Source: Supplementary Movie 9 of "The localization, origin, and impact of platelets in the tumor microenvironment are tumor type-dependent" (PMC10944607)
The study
The authors compare two mouse tumours, AT-3 mammary tumours and B16F1 melanoma, asking where platelets are found in them and what platelets do there.

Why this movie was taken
It is part of the intravital description of platelets in tumour vessels. A wild-type mouse carrying an AT-3 tumour in the dorsal skin was injected intravenously with fluorescent antibodies to GPIX (red, platelets) and fibrin (magenta, fibrin), and is viewed live, by the paper's method through a dorsal skinfold chamber. The green is not labelled; it is probably FITC-dextran, a plasma tracer used in companion movies. Single panel, 162 frames; the printed clock runs from 00:00 to 14:24, most likely min:s, so about 5 s per frame. Scale bar 20 µm.

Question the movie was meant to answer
Where are platelets and fibrin in the tumour microcirculation, and how do they behave over time relative to each other and to the vessels?

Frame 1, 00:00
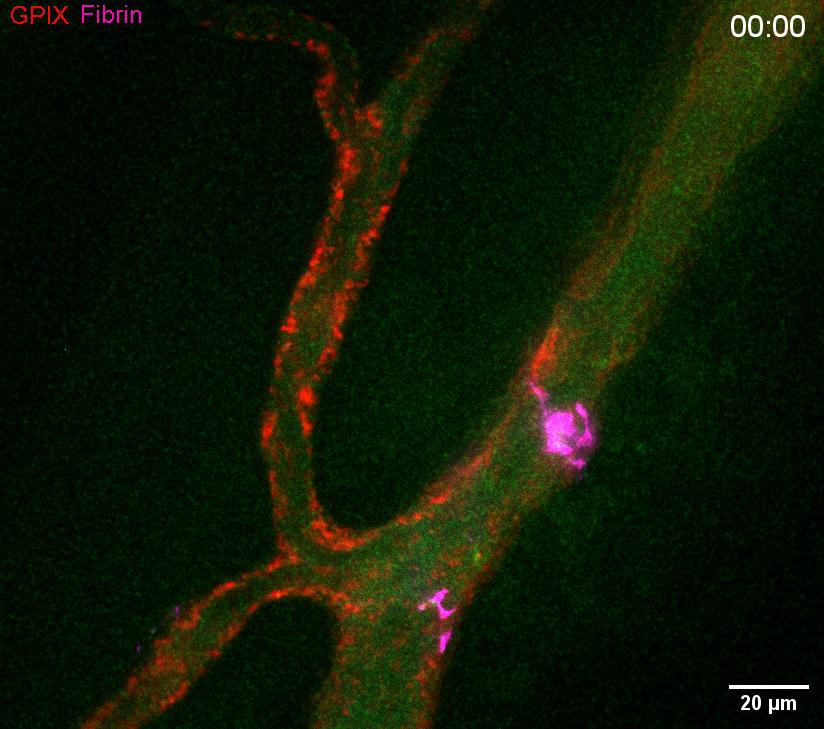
These are branching AT-3 tumour microvessels, endothelial tubes carrying blood past the unlabelled tumour tissue. Platelets, marked by GPIX, a subunit of the GPIb-IX-V receptor that binds von Willebrand factor, normally circulate without sticking. Fibrin forms where thrombin cleaves plasma fibrinogen, often, though not only, on the surface of activated platelets. The movie asks whether platelets and fibrin share sites in these vessels, and whether either deposit grows, moves or blocks flow.

At the start, platelets and fibrin are arranged differently. GPIX outlines the walls as rows of small puncta, densest along the narrower branch and around the junction, suggesting many single platelets or small groups resting on endothelium rather than one large thrombus. The diffuse GPIX signal within the lumen probably includes platelets passing too fast to resolve. Fibrin is instead focal: a compact mass about 13 µm across at one wall of the wider vessel, with a strand reaching toward the opposite wall near a GPIX-rich patch, and smaller pieces near the junction. No comparably dense platelet aggregate covers the fibrin. The probable plasma tracer fills the lumens on both sides of the main mass, so the vessel does not look fully blocked, though one frame cannot show flow.

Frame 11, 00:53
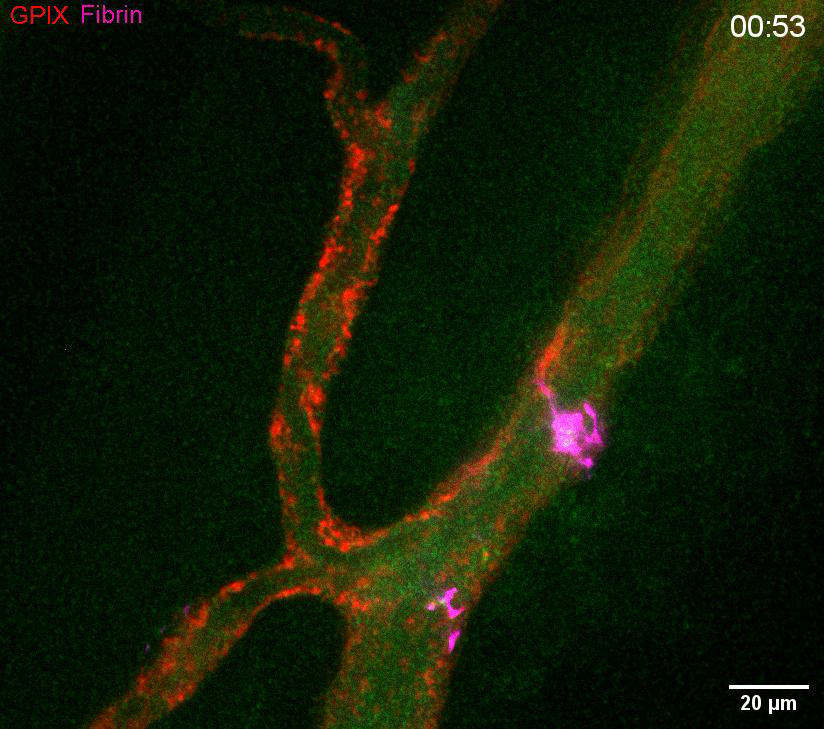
Both deposits mostly hold their positions through this first minute. Along the narrower branch, many of the same GPIX puncta and clusters, including the bright one on the inner wall above the junction, keep their places relative to the vessel, which shifts as a whole by about 2 µm with the tissue. Platelets carried freely by blood would normally cross this field within seconds at most, so this persistence supports the earlier reading that they are attached to the endothelium. The bond is unknown; von Willebrand factor is one candidate. The clusters do not build into a larger thrombus.

The main fibrin mass and the pieces near the junction keep their outlines, so they are probably older, anchored deposits with little net growth or lysis on this timescale. The strand still runs from the mass to the opposite wall. By 00:53 GPIX signal overlaps its wall end more, perhaps because platelets contact it there, though a slight focus change could look the same. The plasma tracer still fills the lumen on both sides.

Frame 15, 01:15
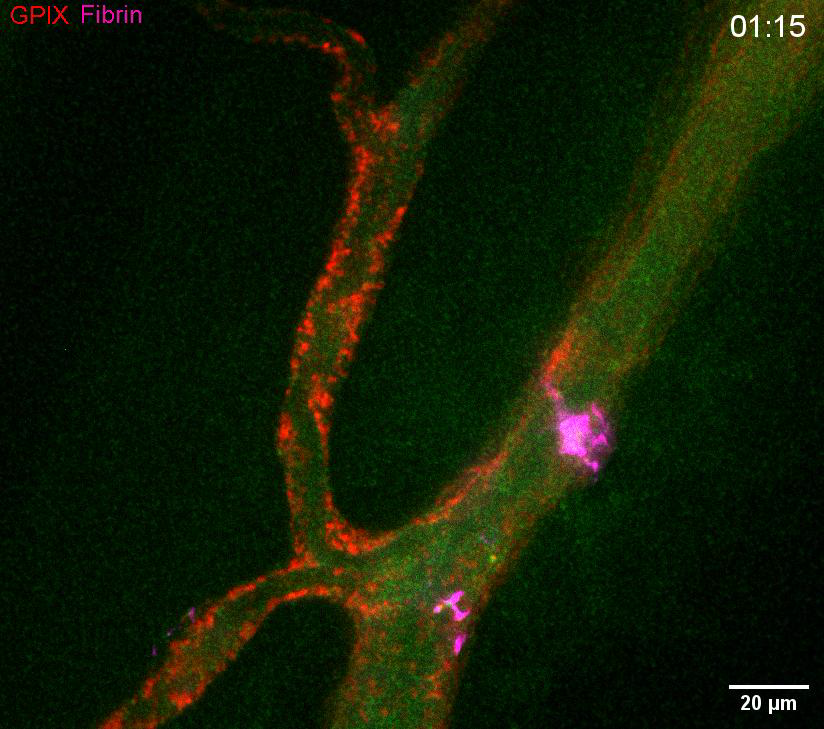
The platelets and fibrin stay in a steady state over these 22 seconds. Along the narrower branch, the GPIX-lined walls keep their main clusters, including the one above the junction, while the whole vessel network shifts about 2 µm. Because platelets, fibrin and walls shift together, tissue movement (probably slow drift) explains the displacement better than platelets crawling or rolling. Small puncta change in sharpness from frame to frame, so brief exchange of single platelets can't be excluded, but no cluster grows.

The fibrin mass, its strand and the pieces near the junction also persist. The mass's outer loops look slightly more filled by 01:15, but the whole mass is also softer, so a depth change is likelier than new fibrin. GPIX at the strand's wall end stays about as strong as at 00:53 while the strand's own fibrin signal dims a little. The overlap therefore neither builds further nor disappears, and whether platelets really touch the strand there remains open. Fibrin here is not visibly drawing in a platelet aggregate.

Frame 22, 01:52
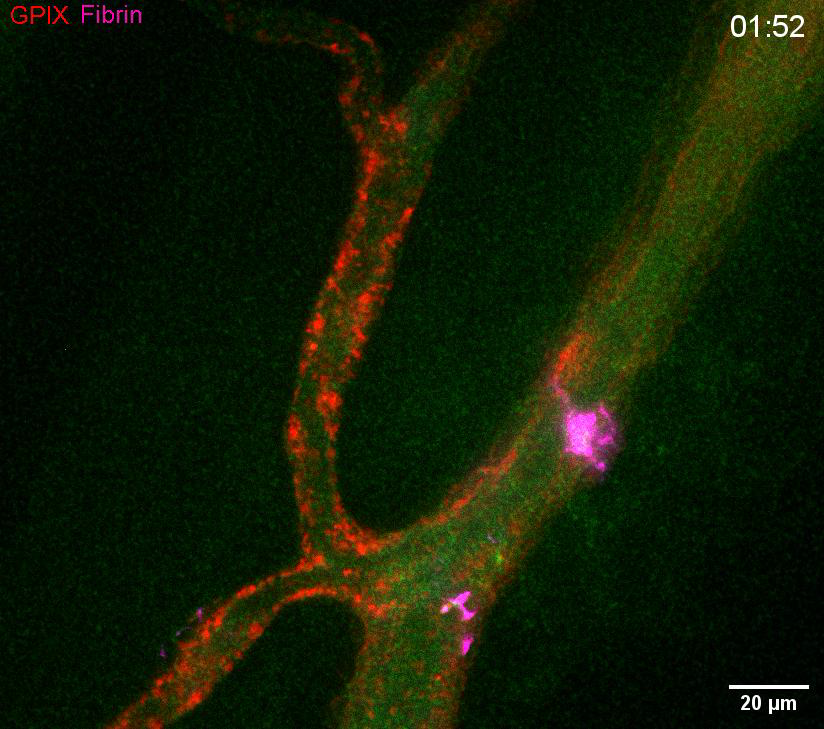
The platelets and fibrin remain attached, with no sign of thrombus growth for nearly two minutes. The large GPIX cluster on the inner wall above the junction and the one facing it both stay in place relative to the vessel, while platelets, fibrin and endothelium again move together by about 2 µm, as expected from tissue motion.

The most noticeable change is below the inner-wall cluster, where a nearly continuous GPIX line thins gradually into separate puncta by 01:52. A few platelets may have let go or rearranged there, but the fibrin strand also looks fainter and the main fibrin mass hazier, so a small focus shift is more likely than platelet loss or fibrin lysis.

The GPIX patch still sits at the strand's wall end without spreading along the strand or over the mass. This supports the view that established fibrin is not actively recruiting platelets here; an older clot surface carrying little active thrombin is one possible reason.

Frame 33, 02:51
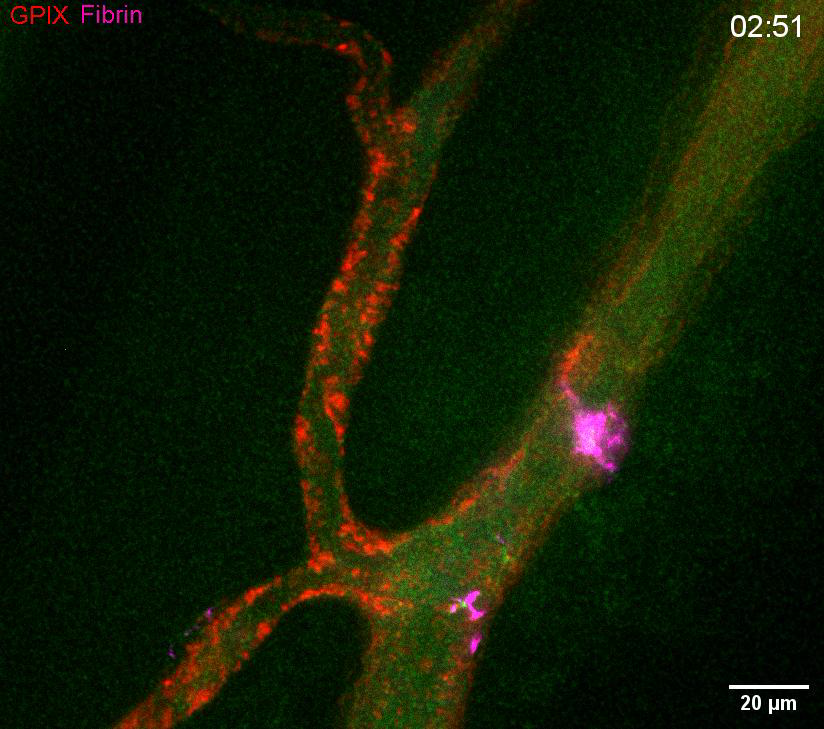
The platelets still line the vessel walls as separate small groups, and the apparent thinning below the inner-wall cluster proves reversible. The short GPIX tail under this cluster, present through the first minute and a half, is weakest at about 02:03 to 02:14, then returns by about 02:36 and at 02:51 is about as strong as at the start. Because it comes back in the same place, a focus change or brief rearrangement of platelets already attached explains it better than new recruitment. The lumen beside it stays open to the plasma tracer, so no thrombus is growing there.

The fibrin strand is likewise clear again and the mass keeps its outline, arguing against lysis. Platelets still meet the strand at its wall end without covering the fibrin, while the whole network drifts about 2 µm with the tissue.

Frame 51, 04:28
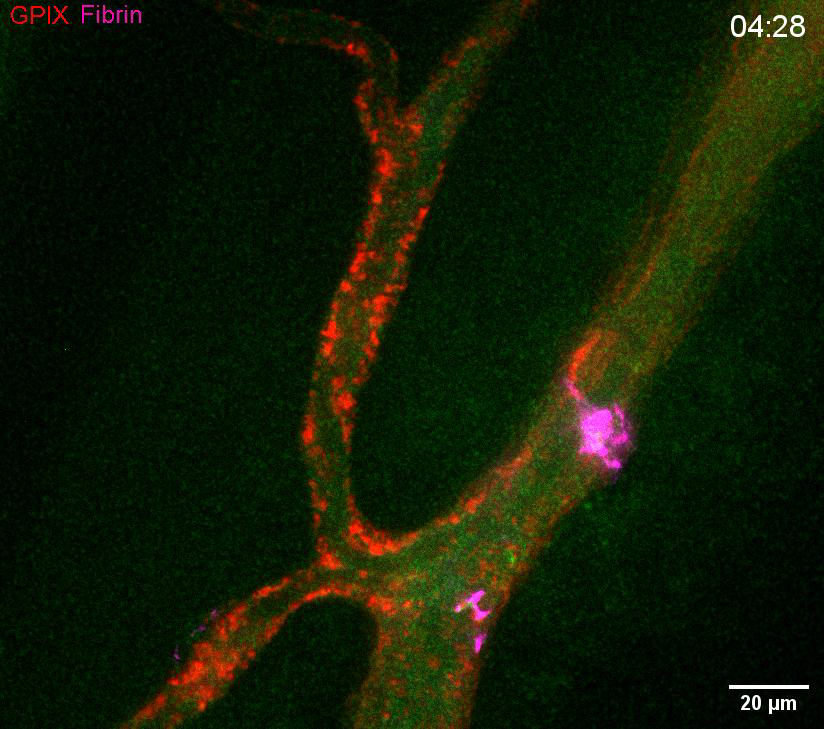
The platelets are filling one vessel while staying constant elsewhere. In the side branch that bulges beyond the junction, GPIX puncta spread from the walls across the vessel face and become denser from about 04:17. The branch's GPIX signal is about a quarter higher at 04:28 than at 02:51, whereas the narrower branch is unchanged. More platelets are probably attaching or collecting there, perhaps because flow slows where the vessel widens. Because the puncta there are also slightly less sharp, some of the gain may be a change in which part of the wall is in focus.

The GPIX patch at the strand's wall end sharpens from about 03:40, and by 04:28 it forms a narrow line overlapping the first few micrometres of fibrin. Platelets may be joining or being drawn along it; αIIbβ3 and GPVI can both support platelet adhesion to fibrin [PMC5838801]. The gain is small and the mass's outer loops also look crisper, so focus could explain it. The mass gains no platelet cover.

The inner-wall cluster's tail shortens again. Fibrin near the junction keeps its shape, and plasma tracer still fills the lumen around the deposits.

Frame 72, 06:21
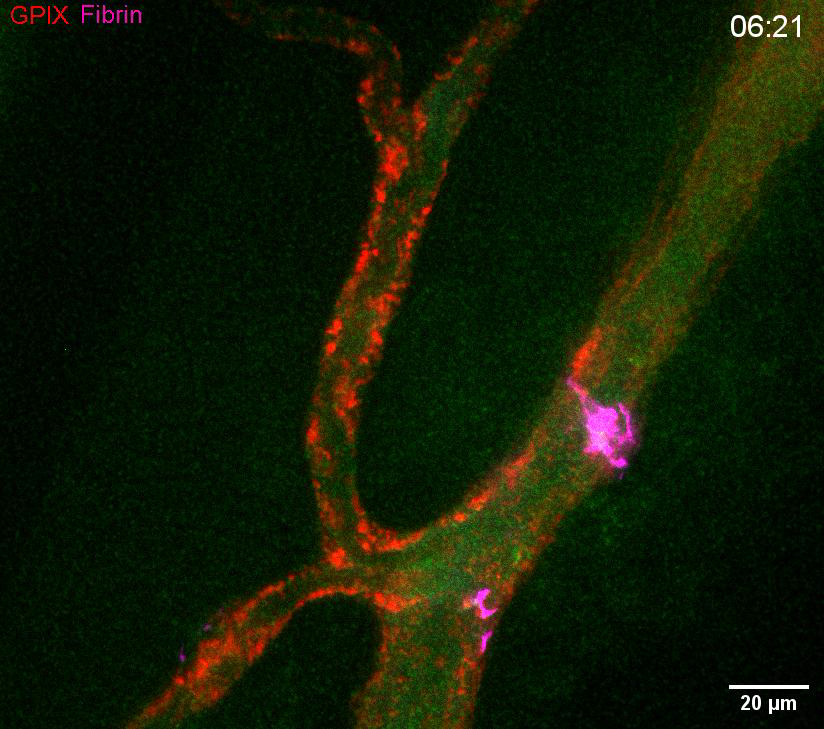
The wall-bound platelets and fibrin stay in place for almost two more minutes, and the bulging side branch keeps the platelets it gained by 04:28. Its GPIX signal holds at roughly that level relative to the narrower branch, so the filling has paused rather than reversed.

The platelets at the fibrin strand do not spread along it. GPIX overlap near the wall end dips between about 04:50 and 06:00, then returns by 06:21 to about its 04:28 level, so this is a fluctuating contact or focus effect, without recruitment that builds up. The mass still gains no platelet cover.

One side arm of the fibrin piece near the junction changes identity rather than vanishing. From about 05:16 its tip loses most of its fibrin signal while GPIX stays bright at the same spot, leaving a small platelet-like body beside more compact fibrin. Local lysis by plasmin or bending of the arm in flow could do this, but the main mass looks crisper and the small piece beside it longer, so tilt or focus is at least as likely.

The inner-wall platelet cluster looks less rounded only at the end, too late to call it dispersal. Plasma tracer still fills the lumen around these deposits, with no occlusive thrombus.

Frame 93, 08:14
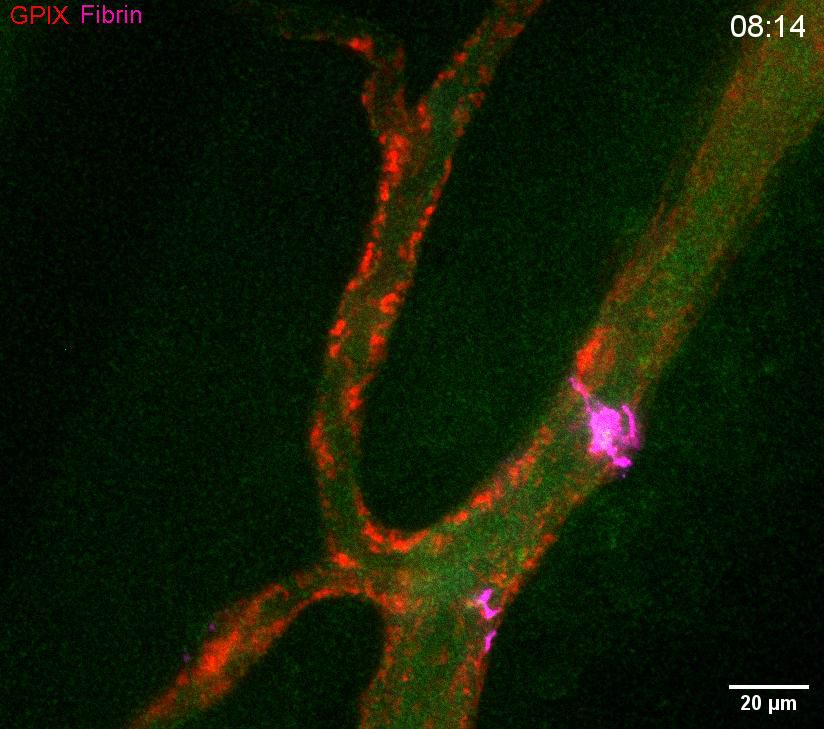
The platelets show their first sign of movement along the vessels. At 08:03 the cluster at the branch point swells toward the inner corner. At 08:08 a GPIX body about 5 µm across lies against that corner, and at 08:14 a similar but hazier one lies farther along the wide vessel, while the branch-point cluster is back to its earlier size. If these are one body, a small platelet group left the branch point and travelled about 22 µm at roughly 2 µm per second, far slower than free blood, as if rolling or catching along the endothelium.

The platelets beside the fibrin strand occupy a broader patch, while the fibrin itself does not visibly grow. From about 06:37 the GPIX signal at the strand's wall end widens from a narrow line into a hazy area several micrometres across. A few platelets may have joined, but GPIX puncta also fill in along the wall between the strand and the junction while those in the bulging side branch blur. A tilt or depth change that brings more of the platelet-lined curved wall into focus fits this pattern, so recruitment there remains unproven.

The platelets still do not cover the fibrin mass. Its outer loop looks more separate, but the core persists. The inner-wall platelet cluster also remains, so its changed shape at 06:21 was not dispersal.

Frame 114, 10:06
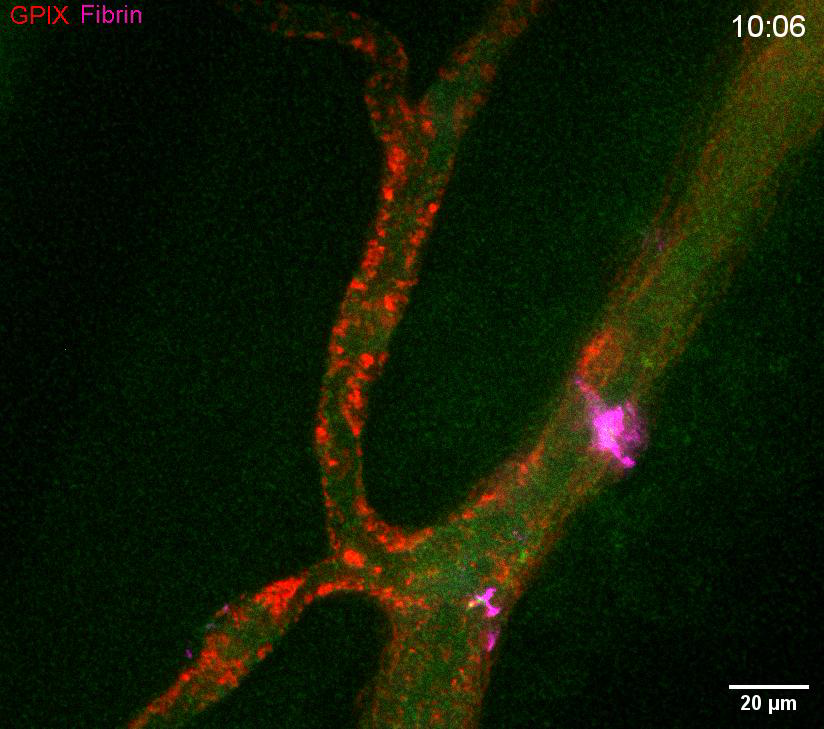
The platelets in the bulging side branch suddenly shift. GPIX there had risen through 09:55, to nearly twice its starting level, though part of this rise reflects depth. Between 09:55 and 10:01 the dense patch in the middle of the branch clears to tracer-filled lumen. In the same image two dense GPIX bodies appear on the junction side: a wedge about 10 µm long in the branch's neck and a hazier mass about 15 by 9 µm where it opens into the wide vessel. At 10:06 the mass has gone and the wedge remains, slightly nearer the junction. Platelets in the narrower branch and on the wide vessel do not change, so focus cannot explain this. A loose aggregate probably broke away and moved toward the wide vessel. The two bodies hold more GPIX than the branch visibly lost, so some platelets probably came from another depth or from farther along the branch.

An earlier change, at 08:25 to 08:30, is different. Platelet puncta across the face of the narrower branch sharpen, the patch beside the strand resolves into a GPIX-rimmed oval, and the fibrin mass's outer loop blurs, all together, as expected when another depth of curved wall comes into focus. Platelets in the oval may surround a vessel opening or an adherent cell.

The fibrin core persists without platelet cover, and the junction piece's arm still carries its GPIX tip. Faint fibrin threads become visible on the wide vessel's wall beyond the oval, either newly formed or newly in focus.

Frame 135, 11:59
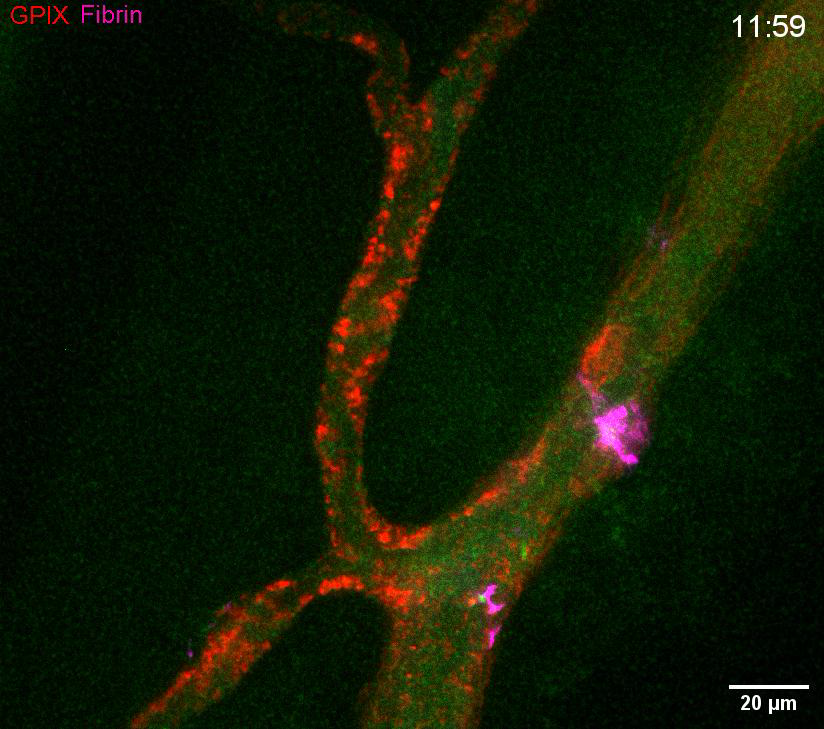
The platelets that made up the dense wedge did not stay: it is gone by 10:12, about 11 seconds after it appeared, leaving an open neck with GPIX-lined walls. The bulging side branch now carries about a third less GPIX than just before the shift, while platelets in the narrower branch stay constant. This strengthens the reading that a loose platelet aggregate detached and embolized toward the wide vessel, although its onward path cannot be followed and no marker here shows why it let go. Many platelets remain farther along the branch, and the pattern there keeps changing from frame to frame more than in the narrower branch, suggesting weaker attachment. The refilling is only slight.

The cluster at the branch point also dwindles over the next minute, with smaller GPIX spots coming and going without rebuilding it. Platelets at the corner between this branch and the wide vessel look denser from 11:05 and are still there at 11:59. A few may have attached there, but the gain is small.

The GPIX-rimmed oval beside the strand persists, so it is probably a stable wall feature or adherent structure rather than passing platelets. The fibrin core and junction piece also remain, with no platelet cover spreading over the core.

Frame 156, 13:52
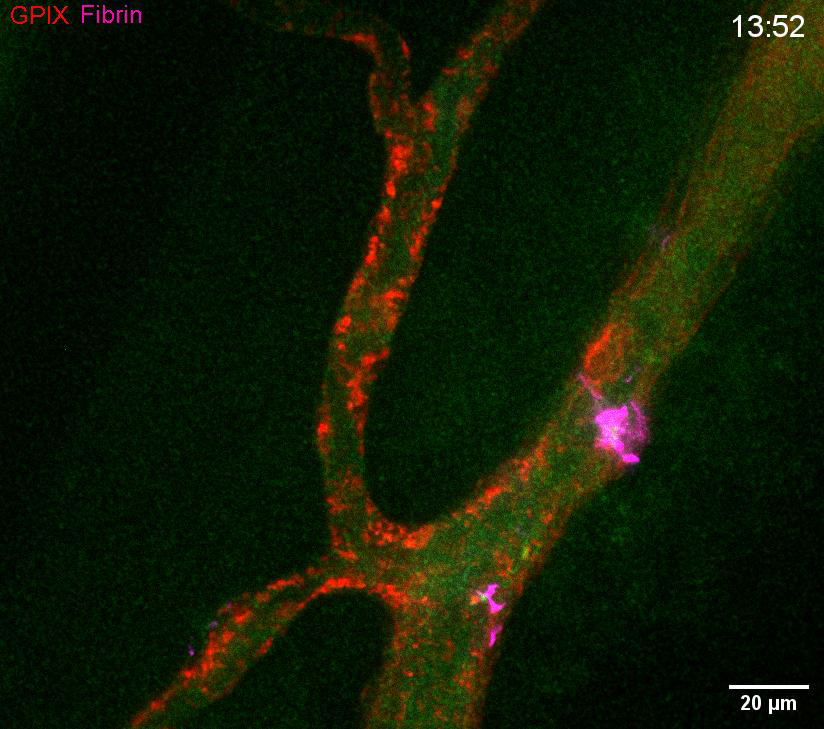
The platelets in the bulging side branch thin a second time, while the coating elsewhere stays put. Between 13:03 and 13:09 the hazy GPIX across its face clears in one step and stays low, leaving lined walls and a clearer lumen. The branch's GPIX falls by about a sixth, back to roughly its level at 00:00, while the narrower branch and the wide vessel below the junction keep the same pattern. A local loss of loosely held platelets fits this better than a field-wide depth change, although no travelling body is seen this time and a small local tilt is still possible.

At the inner corner, where the narrower branch meets the wide vessel, the GPIX patch resolves by 13:52 into separate puncta lying side by side, probably single platelets or very small groups on curved endothelium rather than a fused thrombus. The corner between the side branch and the wide vessel looks thinner again, so the small gain reported at 11:59 was not lasting attachment.

The fibrin core, strand and junction piece persist, and platelets still do not cover the core. A tiny fibrin speck is visible in the wide vessel beside the oval by about 13:14; new fibrin or a newly focused fragment would look the same.

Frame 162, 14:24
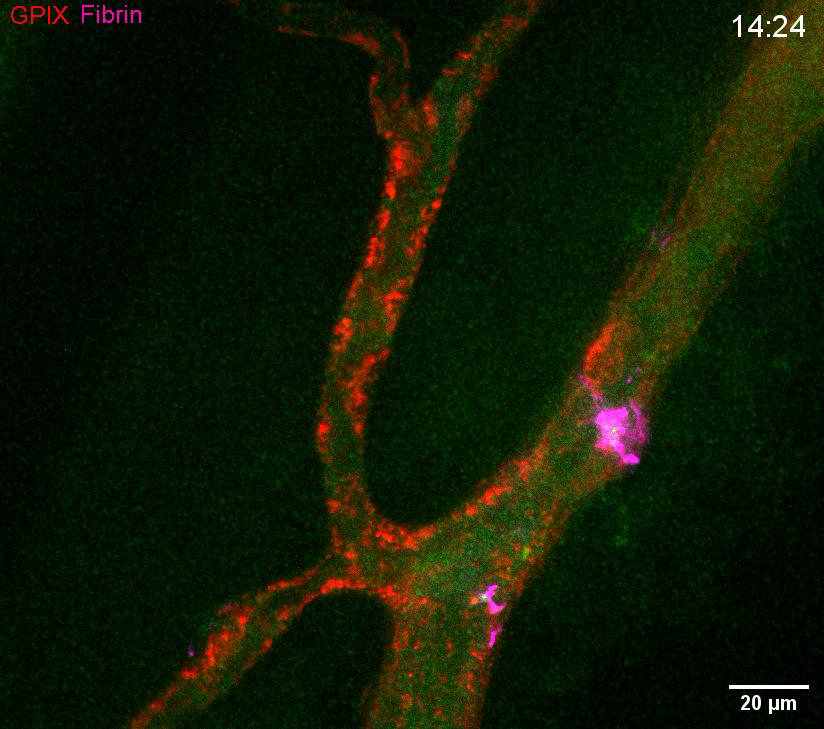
The platelets and fibrin end the movie much as they began, as two largely separate, anchored deposits. At the inner corner, the GPIX puncta seen at 13:52 stay side by side through the last half-minute, which supports a layer of individually attached platelets rather than a fusing aggregate. The bulging side branch keeps its lined walls and clearer lumen, and no dense wedge returns there. GPIX sharpens along a small branch at the far end of the narrower branch while the oval beside the strand has a softer far rim, probably through another small depth change.

Over 14 minutes, platelets line much of the endothelium, while fibrin stays focal and touches them at only a few points. The exception to this stability is the side branch, where GPIX built up for ten minutes, was partly lost in one sudden step and thinned again, ending near its starting level. The fibrin pieces keep their outlines, but the core's signal has dropped by roughly a fifth since 08:14; depth change, bleaching or slow lysis could each contribute. Plasma tracer still fills the lumens. The whole fits stable adhesion on most walls, looser platelet groups that can be shed in one branch, and fibrin that probably formed earlier. The movie cannot show when either deposit formed, what bonds hold them, or how fast blood flows.

